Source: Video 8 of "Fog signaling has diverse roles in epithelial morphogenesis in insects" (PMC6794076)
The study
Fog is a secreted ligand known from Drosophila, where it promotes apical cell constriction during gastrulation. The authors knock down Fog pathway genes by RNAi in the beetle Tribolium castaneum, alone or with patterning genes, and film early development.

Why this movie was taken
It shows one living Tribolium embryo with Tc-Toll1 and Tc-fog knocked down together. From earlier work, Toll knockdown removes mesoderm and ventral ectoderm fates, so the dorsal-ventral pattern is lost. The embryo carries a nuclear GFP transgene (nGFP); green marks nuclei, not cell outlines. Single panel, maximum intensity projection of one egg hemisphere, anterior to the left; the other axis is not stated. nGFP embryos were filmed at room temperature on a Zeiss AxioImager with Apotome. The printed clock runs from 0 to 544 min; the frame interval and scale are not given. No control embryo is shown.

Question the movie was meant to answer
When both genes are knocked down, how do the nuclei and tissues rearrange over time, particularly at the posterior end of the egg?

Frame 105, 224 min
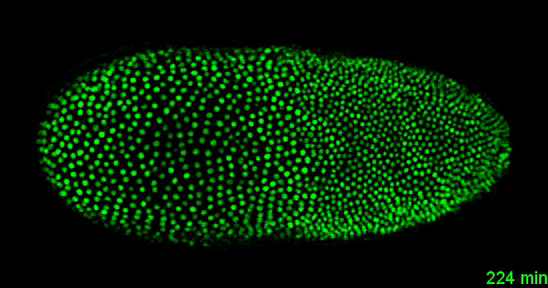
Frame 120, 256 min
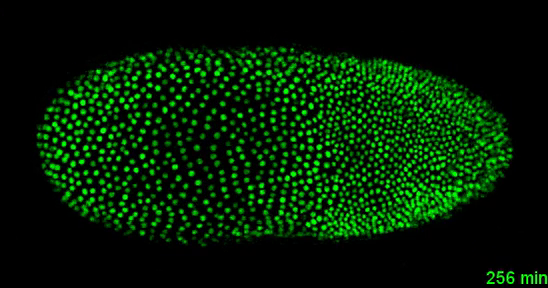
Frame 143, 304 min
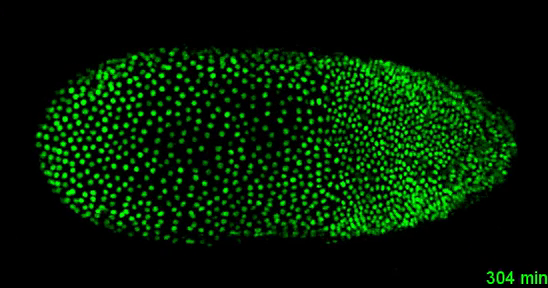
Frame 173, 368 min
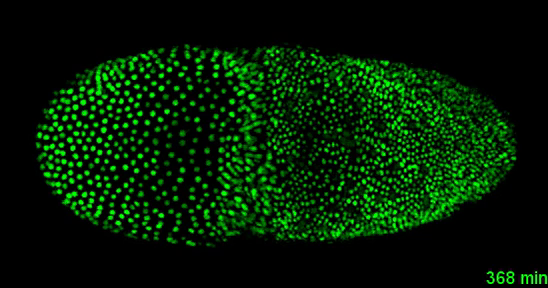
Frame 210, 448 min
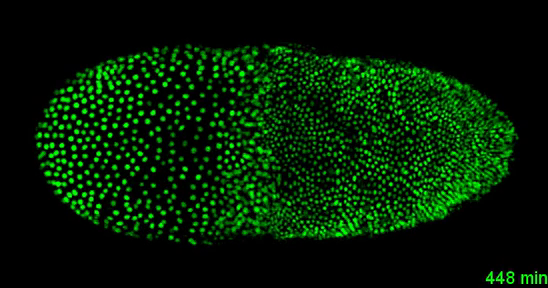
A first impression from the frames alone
The germ rudiment snaps forward by about a tenth of egg length within one time step, compressing only the nearest serosa. Seen: after slow forward creep, the border moves from about 60% of egg length to near mid-egg between 352 and 368 min. The adjacent serosal nuclei crowd and elongate into a transverse band and the outline notches there. Serosal nuclei in the anterior third and the tip of the pole barely move. Inference: such an abrupt step looks like mechanical failure or release (recoil of stretched serosa, loss of an attachment, yielding of the rudiment, or a yolk push) rather than growth or ordered morphogenesis. Contraction of the whole serosa is unlikely because its anterior part stays still. The background does not predict this event.

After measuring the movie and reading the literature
Sudden forward surge of the beetle embryo
In one beetle egg lacking two genes, the embryo's front edge surges forward by about a tenth of the egg within one 16-minute step and crowds the covering layer just ahead of it; similar but smaller surges in two of three single-knockdown eggs hint at a stage event rather than a break, though the cause is untested.

What is missing comes first. This is one double-knockdown embryo and one jump. There is no Toll1-single movie, no replicate, no membrane signal and no faster sampling, so the cause cannot be tested.

The observation is real. Video 8 has 35 time points, 16 minutes apart. The border between large serosal and small rudiment nuclei starts at 48% of egg length, moves back to 60% during condensation, holds from 272 to 336 min, is at 58% at 352 and at 49% at 368. All four measured bands move. Egg outline and anterior nuclei stay put, which excludes drift and splicing. The serosal strip nearest the border shortens by about 40%, with crowded, oblique nuclei.

Two features were missed. The jump returns the border to where it was before condensation, and later the border moves back and forth by up to 5% of egg length per step. Repeated reversal is not what a one-way break predicts.

Other movies give partial support for a stage event. A smaller one-step anterior surge was measured in two of three single-knockdown embryos: fog in Video 1 (about 7%) and cta in Video 7 (about 5.5%). I saw none in the cta embryo of Video 2, and the wild-type head of Video 1 moves forward more gradually where it could be tracked. The embryos were not staged by markers.

The account I favour, at about 55%, is a surge at the change from condensation to extension, when wild-type germband and yolk are known to pulsate (PMC6047830). Here the rudiment is a ring without a posterior fold, so it would press on the serosa joined to it. That link is inference.

Recoil of stretched serosa stays open at about 25%. The strip returns to blastoderm packing or slightly above, and the thinnest zone (200-220 px) also shortens by 384 min; but serosa at 160-200 px keeps its stretch. Wild-type dorsal serosa is known to be under tension (PMC7645651). A tear on the hidden side cannot be excluded. Division in the rudiment is a possible trigger by timing only. Contraction of the whole serosa is excluded on the visible side, as the first reader said.

The paper uses the movie only to show absent posterior folding. Figure 7C, the one panel of this knockdown, fits the state before the surge, and the passages I read do not mention the surge. What is new is small: a single case of sudden advance with local serosal crowding. Fast membrane imaging of Toll1, fog and double knockdowns, with laser cuts and yolk flow, would separate surge from recoil.

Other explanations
1. Elastic recoil of stretched serosa as main driver (about 25%; may add to the leading account). For: the strip was thinned and returns to about blastoderm packing; the border returns to 48% EL; x 200-220, thinnest before (0.50), reaches 0.94 by 384 min; laser cuts show rising tension in wild-type dorsal serosa (PMC7645651). Against: serosa at x 160-200, also thinned (about 0.8 against 1.3), does not shorten; packing ends slightly above the starting value with distorted nuclei; later movement goes both ways.
2. Tear or lost anchor (about 10%). For: knockdown of this pathway opens holes at the border (seen in Videos 1 and 7); a hole appears in the rudiment by 512-544 min. Against: no gap on the visible side at the jump, all 4 bands advance together, and the border later reverses. The hidden hemisphere cannot be checked.
3. Softening by divisions in the rudiment (about 10% as trigger). For: mean nuclear scale falls 1.31 (288 min), 1.24 (352), 1.17 (400); diffuse-GFP patches at x 320-390 are 0.7-1.2% of area at 336-352 against 0-0.2% at 240-320. Against: small values, timing only, similar patches continue to 416 min.
4. Drift, rotation or spliced frames: excluded.
5. Whole-serosa contraction: excluded on the visible side, anterior serosa is still; the first reader was right on this.

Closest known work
Nearest: PMC6047830 (Benton 2018), opened by passages: wild-type germband and yolk pulsate and rotate within the serosa after window closure (citing its reference 14, not opened). Same: stage and back-and-forth movement. Differs: that germband lies inside and free of the serosa. Left as new: one embryo in which the rudiment is still joined to the serosa and a one-step surge returns the border to 48% EL and compresses the nearest serosa.
PMC7645651 (Jain 2020), opened by passages: wild-type dorsal serosa recoils from laser cuts; yolk and eggshell attachment named as possible forces. Differs: recoil is induced; no spontaneous border retreat in the passages read.
PMC6794076, the source, opened: folding loss and border holes, no surge in passages read.
PMC13569860 and PMC11274815: abstract openings only. Muenster 2019 on eggshell attachment: seen only as a citation, a lead not a test.

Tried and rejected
Density-only border changepoint failed because crowded serosa mimics rudiment; nuclear size replaced it. Nearest-neighbour shift is uninformative where spacing is below the movement, so used only in anterior serosa. Cumulative counts lose about 11% of serosal nuclei to overlap, so strain is approximate. The area metric in Video 1 is noisy (wild-type losses up to 19.8% per step); its largest gains fall at 360 min in wild type (9.1%) and 375 in fog (7.3%), but fog has others of 7.1-7.2%, so it does not single out the surge. Intensity border trackers failed in the ventral fog band, the second cta band and wild type after 345 min. My earlier claim that the thinnest serosa never shortens was wrong at 384 min and is withdrawn; so is the claim of an abrupt wild-type surge.

